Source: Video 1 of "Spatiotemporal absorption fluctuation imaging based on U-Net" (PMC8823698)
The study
The authors develop a full-field, label-free optical angiography method for live 2.5-day-old chicken embryos. A neural network is given slices of raw video containing both space and time, and is used to map blood flow.

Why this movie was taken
It is the raw, unprocessed recording behind one of the example angiograms. No treatment or dye is described. The embryo is lit with low-coherence light (540 nm centre, 10 nm bandwidth); red blood cells absorb more of this light than the background tissue fluid, so they look darker. There is one greyscale panel, with black side bars. The raw images are 256 × 256 pixels, covering about 0.83 × 0.83 mm. The camera ran at 500 frames per second with 100 µs exposure; the real time between frames of this movie file is not stated, and no clock or scale bar is visible. The part of the embryo filmed is not stated.

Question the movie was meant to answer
Where in the field of view do red blood cells move, and how does their movement vary from place to place and over time?

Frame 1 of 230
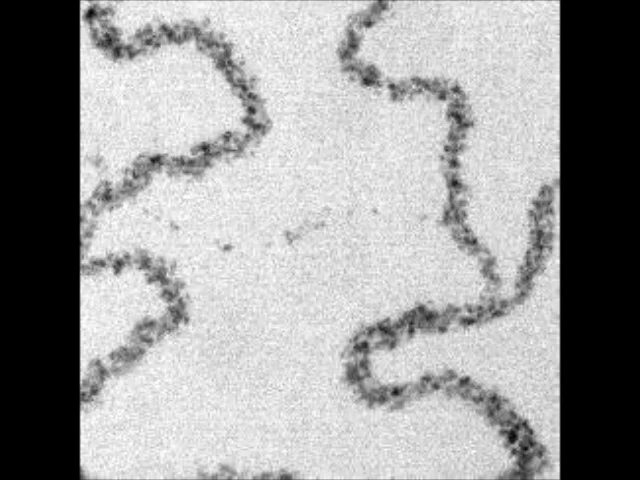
The circulation of a 2.5-day chick embryo is, in essence, a beating tubular heart pushing plasma and primitive red cells through endothelial tubes. This thin, winding network is probably part of the yolk-sac plexus, where other work shows that red cells arise in blood islands, stay nucleated and carry haemoglobin. Haemoglobin absorbs the 540 nm light, so the red cells mark the lumens from within, while plasma, endothelium and surrounding tissue stay nearly invisible.

At this moment several tortuous vessels, roughly 30–50 µm wide, are well filled with blood. Their grainy texture comes from single red cells and small clusters separated by plasma gaps; the darkest spots are probably cells overlapping in depth. On the right, a narrower branch meets a wider vessel, and its cell column thins just before the junction, so the two carry different cell loads there. Between the main vessels, a loose trail of isolated cells suggests a fine channel that few red cells enter, its walls unseen.

One frame cannot show direction, speed or pulsation, or whether any cell is stationary. The recording tests this: where absorption fluctuates as cells pass, blood is moving, and the fluctuation should differ between full vessels and sparse ones.

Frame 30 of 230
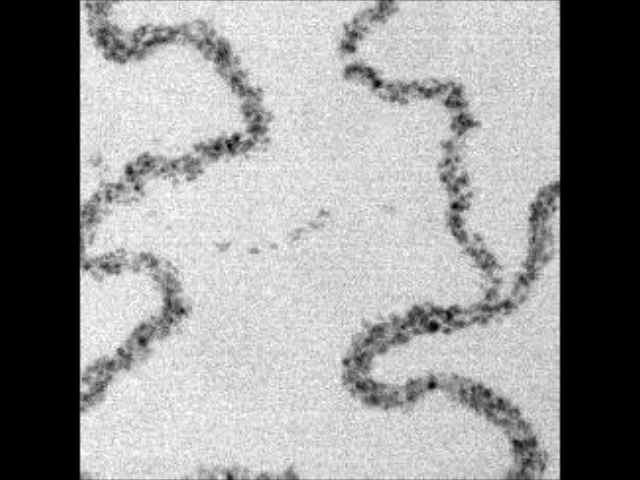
Blood moves one way through every vessel. In the upper left vessel it runs round the bend toward the field edge, and the lower left vessel carries it away from that edge. On the right, both arms run toward their junction and then on to the hairpin bend. Most full vessels carry cells about 6–8 µm per frame, but the second arm, which enters from the right edge, only about 3. All slow together after about frame 20, the first hint of a shared pulse. The file skips images in a fixed pattern, so two of every five steps look twice as long, and single steps say little about speed.

In the fine channel, isolated red cells travel in file from the left-hand vessels toward the right-hand network, covering roughly 50–90 µm while keeping their order. High resistance in a narrow tube, or a small pressure difference between its ends, could explain this slow drift. Midway, two small grains stay put while cells pass, so they are probably fixed absorbers in the tissue, like a faint spot beside the upper left vessel.

Plasma gaps come and go while vessel outlines barely change, so the changing absorption comes from cell traffic, not obvious wall movement. The thinning near the junction was partly a passing gap, since cells later fill it. Two cell files run side by side past the junction, as merging laminar streams would.

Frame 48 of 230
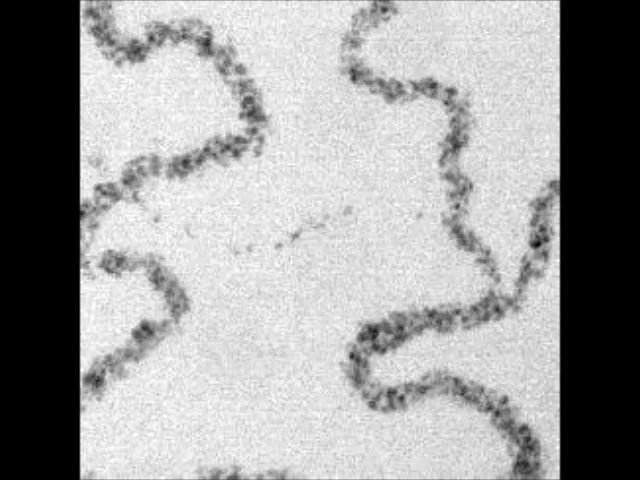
The junction on the right works as a confluence. Clusters in the narrow branch advance into it, and a dense train of red cells in the shared vessel shifts away from it toward the hairpin bend, with a lighter, plasma-rich stretch opening behind. Converging flow would fit the venous side of the plexus, but the movie does not establish that. The narrow branch has thinned again at its mouth, so it delivers cells in irregular packets, and the mix downstream probably depends on which branch happens to be richer in cells.

The full vessels on both sides pass their slowest point near frame 34 and run about a third faster by the end. Speeding up together in separate networks points to a shared rise in driving pressure, perhaps a heartbeat.

In the fine channel, isolated cells keep their order and drift about 35–50 µm toward the right-hand network, without obvious stops or reversals. Cells following them trace the path back to the upper left vessel, suggesting a thin cross-connection fed from there, with a weak but sustained pressure drop. The spot beside that vessel still has not moved, so it contributes absorption but no flow.

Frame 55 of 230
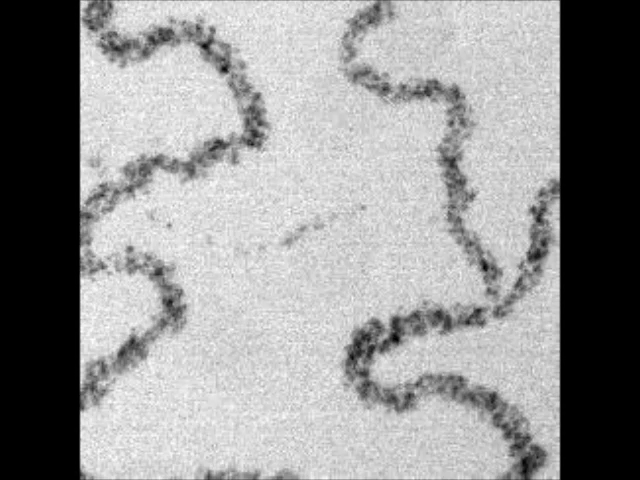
The lower left vessel carries red cells in from the field edge, round the bend and away again while all full vessels run in a fast phase. A plasma-rich gap at its entrance fills while the clump just inside is carried some tens of microns toward the bend; a clump beyond the bend advances only about 30 µm. Slower downstream travel fits the somewhat wider lumen there, although cells nearer the wall or an unseen branch could add to it. The feeding cells probably come from the upper left vessel, which curves toward this entrance along the field edge, where a few cells now line the gap between them.

In the fine channel, cells advance by about 15–35 µm, less than cells entering the lower left vessel, so the channel lags in pace as well as cell supply.

At the right-hand confluence, a fresh packet nears the narrow branch's mouth as the previous dense train clears downstream, supporting intermittent delivery.

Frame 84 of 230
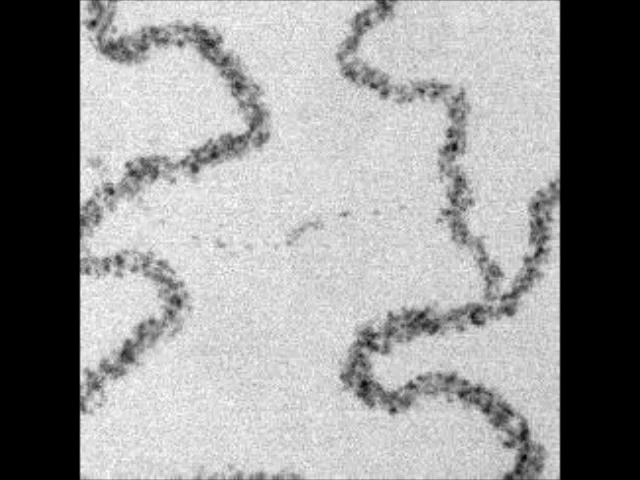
The fine channel proves to be a working cross-connection: its leading red cell crosses about 130 µm of tissue, reaches the edge of the right-hand network's narrow branch and is lost among the cells there, while others follow in file.

Midway along the channel, a short curved streak persists while isolated cells continue beyond it. Part of it is the pair of fixed grains; the rest is cells that move more slowly and crowd together there before spreading out again. If the channel is unbranched, cells should slow where its lumen widens.

The full vessels slow together a second time, to about 70% of their fast pace near frame 76, some 43 frames after the first low point, and have recovered about half of this by the end. The channel shows no abrupt change, so high resistance or damping may soften the pulse there.

At the confluence, the narrow branch's mouth fills, empties and fills again, and packets appear in the shared vessel. Vessel outlines stay put, and these fillings come several times within one slow–fast cycle, so uneven cell spacing explains them better than wall constriction or the heartbeat.

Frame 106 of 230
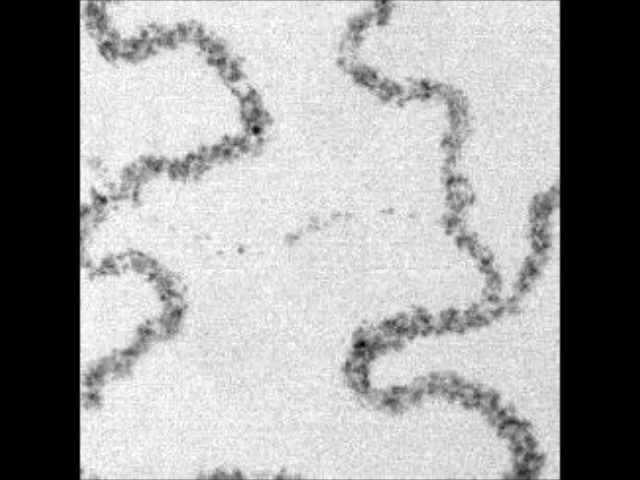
Flow through the fine cross-connection varies along its length and gathers pace modestly. One red cell upstream of the midway streak travels about 35 µm, while one beyond it covers about 75 µm. If the channel is unbranched, this fits a smaller effective lumen downstream, though an unseen tributary could also add flow. Several cells move farther in the second half of the interval than in the first. The full vessels have already sped up together by about frame 90, so the channel probably feels the same rise in driving pressure later and more weakly, as a damped, high-resistance path would.

The streak thins to its two fixed grains with separate cells strung on toward the right-hand network, so the crowding there was temporary and not a plug. A small spur of cells leaves the upper left vessel in line with the channel, probably marking its inlet.

At the confluence, both arms reach the junction thinly filled, so cell supply fluctuates in the second arm too. That arm is about as wide as the narrow branch, roughly 35 µm, but its cells are more crowded and move less than half as fast. The stationary spot remains in place.

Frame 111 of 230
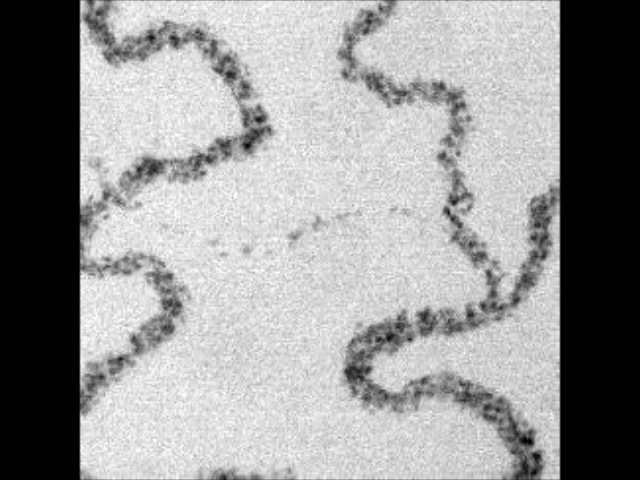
The full vessels are near the end of a fast phase. In the upper left vessel, a plasma gap and the dark cell cluster beyond it move roughly 25–30 µm round the bend, toward the field edge where the lower left vessel begins. This strengthens the idea that one feeds the other.

Downstream of the confluence, two neighbouring clumps travel about 30–40 µm toward the hairpin with their spacing nearly unchanged, while the dense train inside the hairpin advances a similar distance. Over the same time, an isolated cell upstream in the cross-connection covers only about 10–15 µm, so the channel again lags in pace as well as supply, as a narrow, high-resistance tube would.

Both arms bring cells back to the junction, ending the joint thinning, and the first new clump enters the shared vessel. Motion never visibly stops or reverses, so the shared pulse modulates a continuous forward flow.

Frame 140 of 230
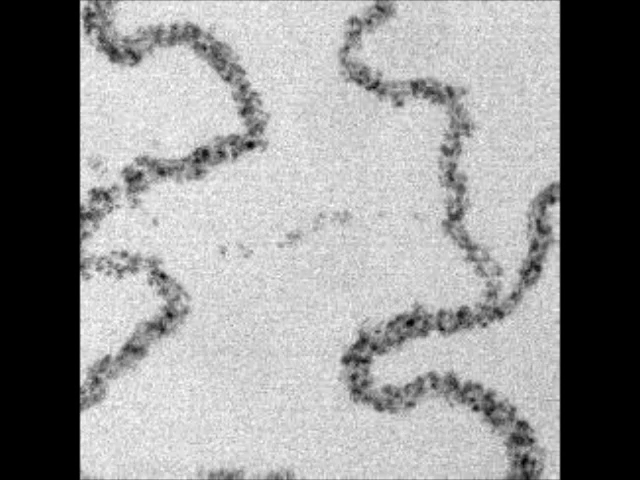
A third shared slow phase passes through the full vessels: blood on both sides drops to about 70–75% of its fast pace near frame 119 and is fast again by about frame 130. Low points near frames 34, 76 and 119 are evenly spaced, about 43 frames apart, so this is very probably the heartbeat reaching the plexus.

The cross-connection keeps drawing a trickle of red cells from the upper left vessel. A lone cell leaves the spur there around frame 127 and moves about 40 µm down the channel, strengthening the case for an inlet. Over 100 µm of channel ahead of it holds almost no cells, so entry is intermittent. Plasma skimming, in which a small side branch draws mainly the cell-poor fluid near the parent wall, would explain this, though the movie cannot show plasma flow directly. Midway, cells keep their order and advance about 20–30 µm over the second half of the interval.

At the confluence, the narrow branch's mouth empties and refills, and a lighter stretch then travels 30–40 µm along the shared vessel toward the hairpin. Its cell gaps thus appear to survive merging, before the branch thins again.

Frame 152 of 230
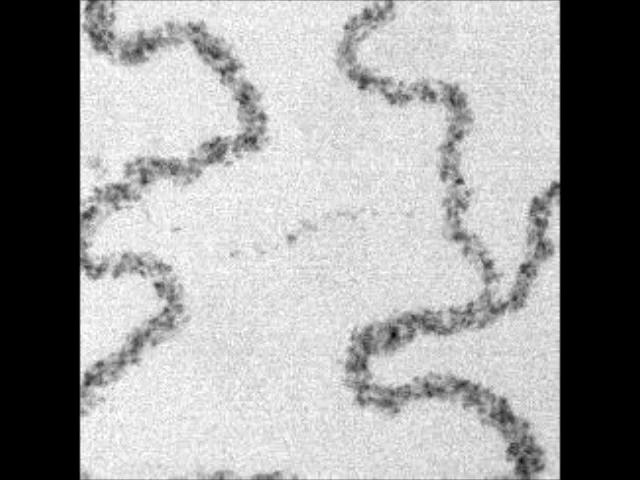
The two left-hand vessels look like one continuous loop: red cells line the field edge between them, and cell patterns cross from the upper vessel into the lower one, so the first very probably feeds the second.

The full vessels leave their fast phase and begin to slow. The cross-connection keeps its steady trickle, but its pace varies along its length. The lone cell near the inlet advances about 40 µm, a pair farther along only about 20 µm, and a leading cell beyond the midway grains about 50 µm. Cells ran slow and fast at these same places earlier, so local differences in lumen, or unseen side channels, fit better than a pulse.

At the confluence, both arms run thin and then refill, and the resulting cell-poor stretch moves into the shared vessel. Farther ahead, a cluster travels about 50 µm toward the hairpin in two-thirds of the interval. A new gap also appears at the narrow branch's uppermost bend, far from the junction, so at least some uneven delivery probably arises upstream.

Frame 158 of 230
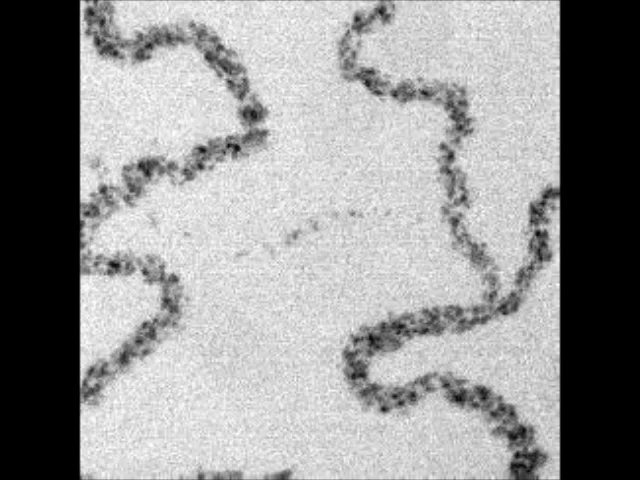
The plexus slides toward a fourth shared slow phase. In the upper left vessel, a red-cell cluster closes on the bend with a plasma gap just ahead of it, and past the hairpin another gap drifts downstream, both more slowly than in the fast phase. Neither vessel stalls: the apparent halt over the last two frames comes from the file's short steps, and cells keep moving forward. Individual cells keep recognizable neighbours in both networks.

Slowing in separate vessels at the same time points to a fall in driving pressure between heartbeats, not a local plug, and it comes when the earlier spacing of slow phases predicts.

In the cross-connection, the lone cell near the inlet advances about 20 µm and a leading cell about 25 µm, while a dark cell in the midway stretch moves only about 10 µm. Much of the darkness there is the fixed grains, which make that cell look more stuck than it is.

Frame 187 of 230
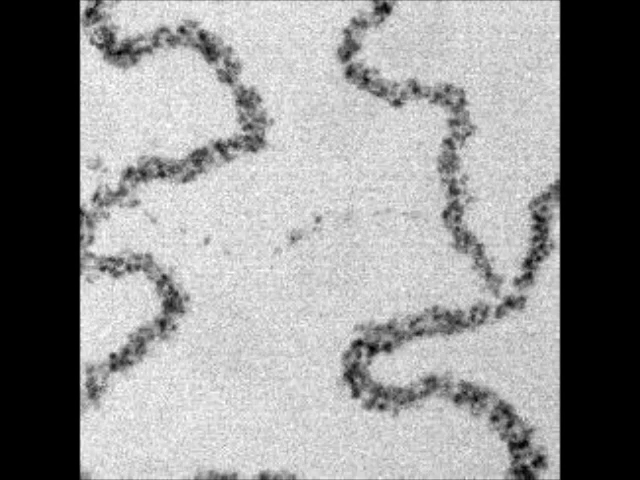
The full vessels pass their fourth slow phase near frame 164 and are fast again by about frame 180. The low point again comes 42–45 frames after the one before, so the rhythm is regular, as a heartbeat would be.

The cross-connection draws in a richer trickle of red cells. Several are now strung out from the spur at the upper left vessel, in a stretch that was nearly empty before, supporting the spur as the inlet. The lone cell ahead of them travels roughly 75 µm but slows as it nears a stretch well upstream of the midway grains, while the cell behind covers nearly 100 µm, narrowing their spacing from about 60 to 40 µm. Earlier cells slowed at the same place, so this is a fixed feature of the channel, not a falling shared pressure. If no branch leaves there, a wider lumen explains it best, since the same flow through a larger section moves more slowly; a tight spot would speed cells up.

Cells keep passing the midway grains one after another, so nothing is lodged there.

At the confluence, the narrow branch's mouth repeatedly empties and refills; finally both arms thin together, leaving one isolated packet at the junction.

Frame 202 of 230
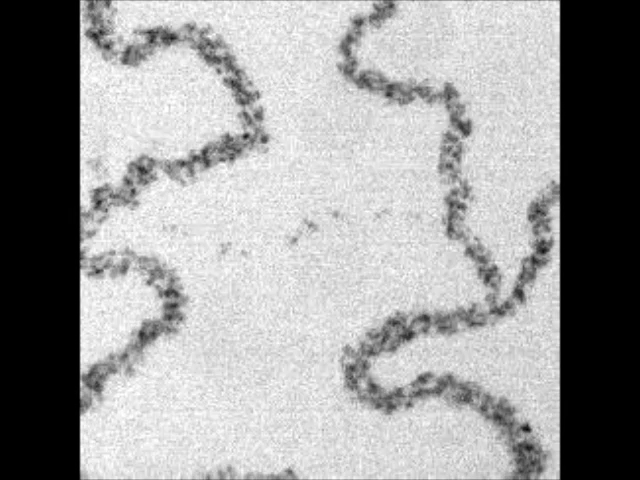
Red cells in the cross-connection drift as one file. A cell ahead of the midway grains, those at the grains and the pair behind each advance about 30–35 µm in the same order, and the cells at the grains separate from them as they move on. This fits a shared pressure drop along one channel.

The shared vessel on the right runs several times faster. A plasma gap leaving the confluence travels roughly 80 µm toward the hairpin in about the first half of the interval, and another past the hairpin moves about 50 µm, then both blur and fill. Cells moving faster along the lumen's axis than near its wall would smear gaps this way. A dense clump ahead of the first gap moves only about half as fast, so cells behind catch up. My earlier claim that gaps survive merging therefore holds only for short distances.

Flow in the full vessels declines from its fast phase through the interval. Both arms refill the junction, replacing the isolated packet with a continuous column.

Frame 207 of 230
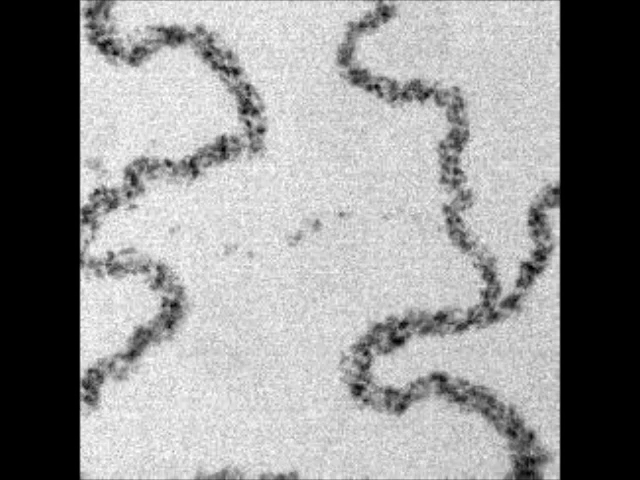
Blood in the full vessels on both sides reaches a fifth slow phase, centred near frame 206 and again about 42 frames after the last. In the upper left vessel, a dark cluster moves only about 25 µm toward the field edge, and a lower left cluster moves about 30 µm. A cluster approaching the hairpin covers less than 20 µm; it lags behind its neighbours, so it probably rides near the wall of the wide stretch there. Such regular, simultaneous slowing fits weaker driving pressure between heartbeats, and cells still move forward throughout.

The cross-connection scarcely registers this: its cells keep their order and drift about 10 µm together, close to their previous pace. Its high resistance or damping could explain that.

At the confluence, a packet from the narrow branch advances about 30 µm into the mouth, with a plasma-rich stretch behind it. A pale seam separates it from cells arriving by the second arm, supporting laminar merging without immediate mixing.

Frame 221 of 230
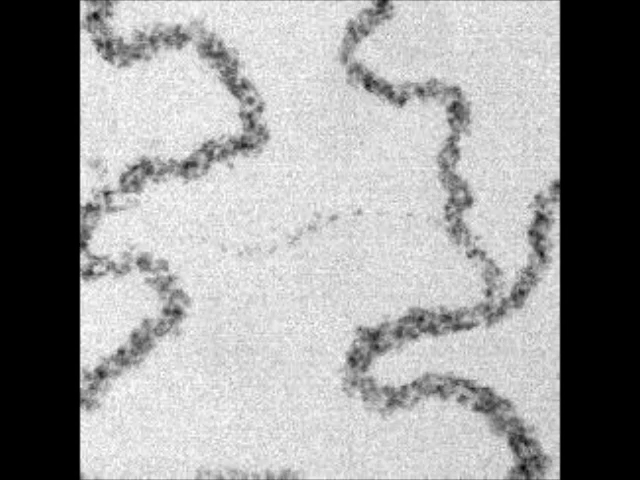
All full vessels leave their slow phase and regain their fast pace by about frame 217, while the cross-connection barely responds. Past the confluence, the lagging dark clump nearing the hairpin advances only about 15 µm in the first third of the interval, then roughly 25–30 µm by about two-thirds. The plasma gap behind it also quickens, covering about 70–75 µm before blurring. The recovery comes on the same schedule as the earlier ones, as a cardiac pulse would.

In the cross-connection, the cell ahead of the midway grains drifts about 30 µm at a nearly even pace and the others keep their order, spaced into a beaded file. Near-steady drift through both phases supports damping or high resistance.

The narrow branch's last stretch stays sparse after its packet enters the junction, although denser cells remain upstream. Its cells still move more than twice as fast as those in the second arm, so it probably remains the larger supplier of cells to the shared vessel, whose column just past the confluence finally thins too.

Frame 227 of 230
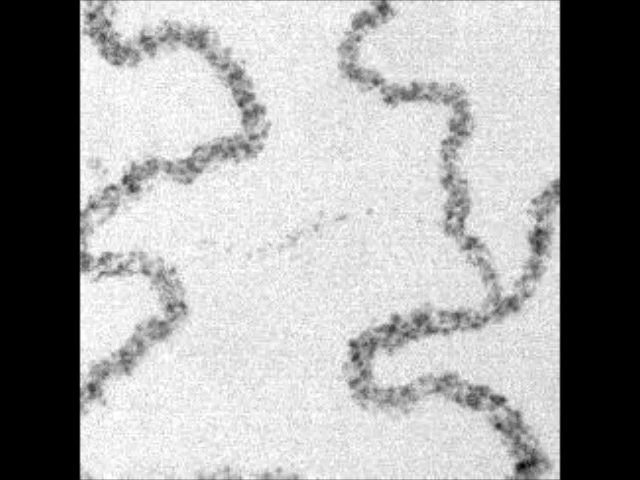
The full vessels on both sides run in their fast phase, about 43 frames after the previous one. Red-cell clusters in the shared vessel keep their shapes over short distances, and a clump nearing the hairpin moves about 25–35 µm in the later part of the interval, while cells in the second arm cover only about 10–15 µm. That arm is slow in every phase, so the difference lies in the vessel, not the moment.

At the confluence, the narrow branch's last packet merges and leaves its mouth almost clear. A fresh file of cells then closes the gap over about 50 µm as the second arm thins just above the junction. Which arm looks fuller at the junction therefore changes within a few frames.

In the cross-connection, the file drifts about 15–20 µm in unchanged order.

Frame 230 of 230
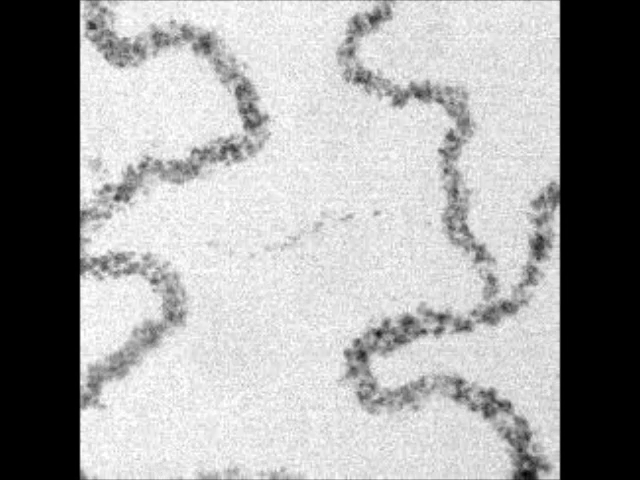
The plexus ends the recording in a fast phase, with flow unevenly shared among vessels. At the confluence, clusters in the narrow branch advance about 25 µm toward the junction, while those in the second arm cover only about 10 µm. The narrow branch has been the faster feeder all along, and with a similar lumen it probably carries about two-thirds of the blood reaching the junction. Its mouth opens again into a small plasma-rich gap behind the cells that have just merged, so delivery remains intermittent.

Past the confluence, clumps on either side of the hairpin keep their shapes and move roughly 25 µm. In the upper left vessel, a cluster moves nearly as far toward the field edge.

The cross-connection's file drifts about 10–12 µm in order, matching the second arm's pace, as it has for much of the recording. The movie stops before the next slow phase is due.

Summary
The heart of this 2.5-day chick embryo drives primitive red cells through a fixed network, probably yolk-sac plexus; haemoglobin absorption marks the cells. Times are frame numbers because the real interval is unknown and uneven: two of every five steps cover about double time. In the left-hand loop, red cells run from the upper vessel along the field edge into the lower one throughout. On the right, a narrow branch and a second arm of similar width merge, and the shared vessel carries cells round the hairpin. Cells arrive there in irregular packets separated by plasma-rich gaps. A thin cross-connection, fed by a spur of the upper left vessel, carries sparse cells in file to the right-hand network. All full vessels slow together by about 30% near frames 34, 76, 119, 163 and 206 and speed up between, a regular pulse of about 43 frames. The movie ends in a fast phase. Vessel outlines change by about 1 µm at most between fast and slow phases, so moving cells explain the changing absorption.

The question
The movie answers this largely. Red cells move through the left-hand loop, both arms of the confluence, the hairpin vessel and the cross-connection, always forward. A spot beside the upper left vessel and two grains midway along the cross-connection stay put throughout, so they absorb light without flowing. Movement varies by place: cells average about 6–8 µm per frame in most full vessels but only about 3 in the second arm and the cross-connection. Within the cross-connection, pace follows fixed fast and slow stretches. It varies over time through the shared pulse, which is about half as strong in the cross-connection and arrives about 9 frames later. Packets at the confluence recur several times per cycle, so they are not the pulse. Real speeds stay unknown. If the pulse is the heartbeat, which is typically 2.5 per second at stage HH18 [PMC4827265] and about 100 per minute in another day-3 preparation [PMC10586597], the faster vessels would carry cells at very roughly 0.5–0.8 mm/s.

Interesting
1. The cross-connection receives few cells, intermittently, though fed by a full vessel (frames 111–187). This could mean plasma skimming and perhaps a channel that will later regress or enlarge. The sparse supply is certain; the cause is a guess. Tracer particles in plasma, with repeated imaging over hours, would test both.

2. Cells reach the confluence in packets, with gaps already present upstream (frame 152), and a pale seam can separate the merging streams (frame 207). The narrow branch moves its cells more than twice as fast as the second arm, whose cells are more crowded. Uneven splitting at upstream branches could cause both. I am confident of the packets and the speed difference, less so of their origin. Wider-field cell tracking with simultaneous counts in each arm would test it.

3. The full vessels share one regular pulse, while the cross-connection follows it weakly and late. A heartbeat damped by a high-resistance path would explain both; the regular timing makes a cardiac source very likely, but nothing here records the heart. Timestamped imaging with simultaneous heartbeat recording, then altering heart rate by temperature, would test it.

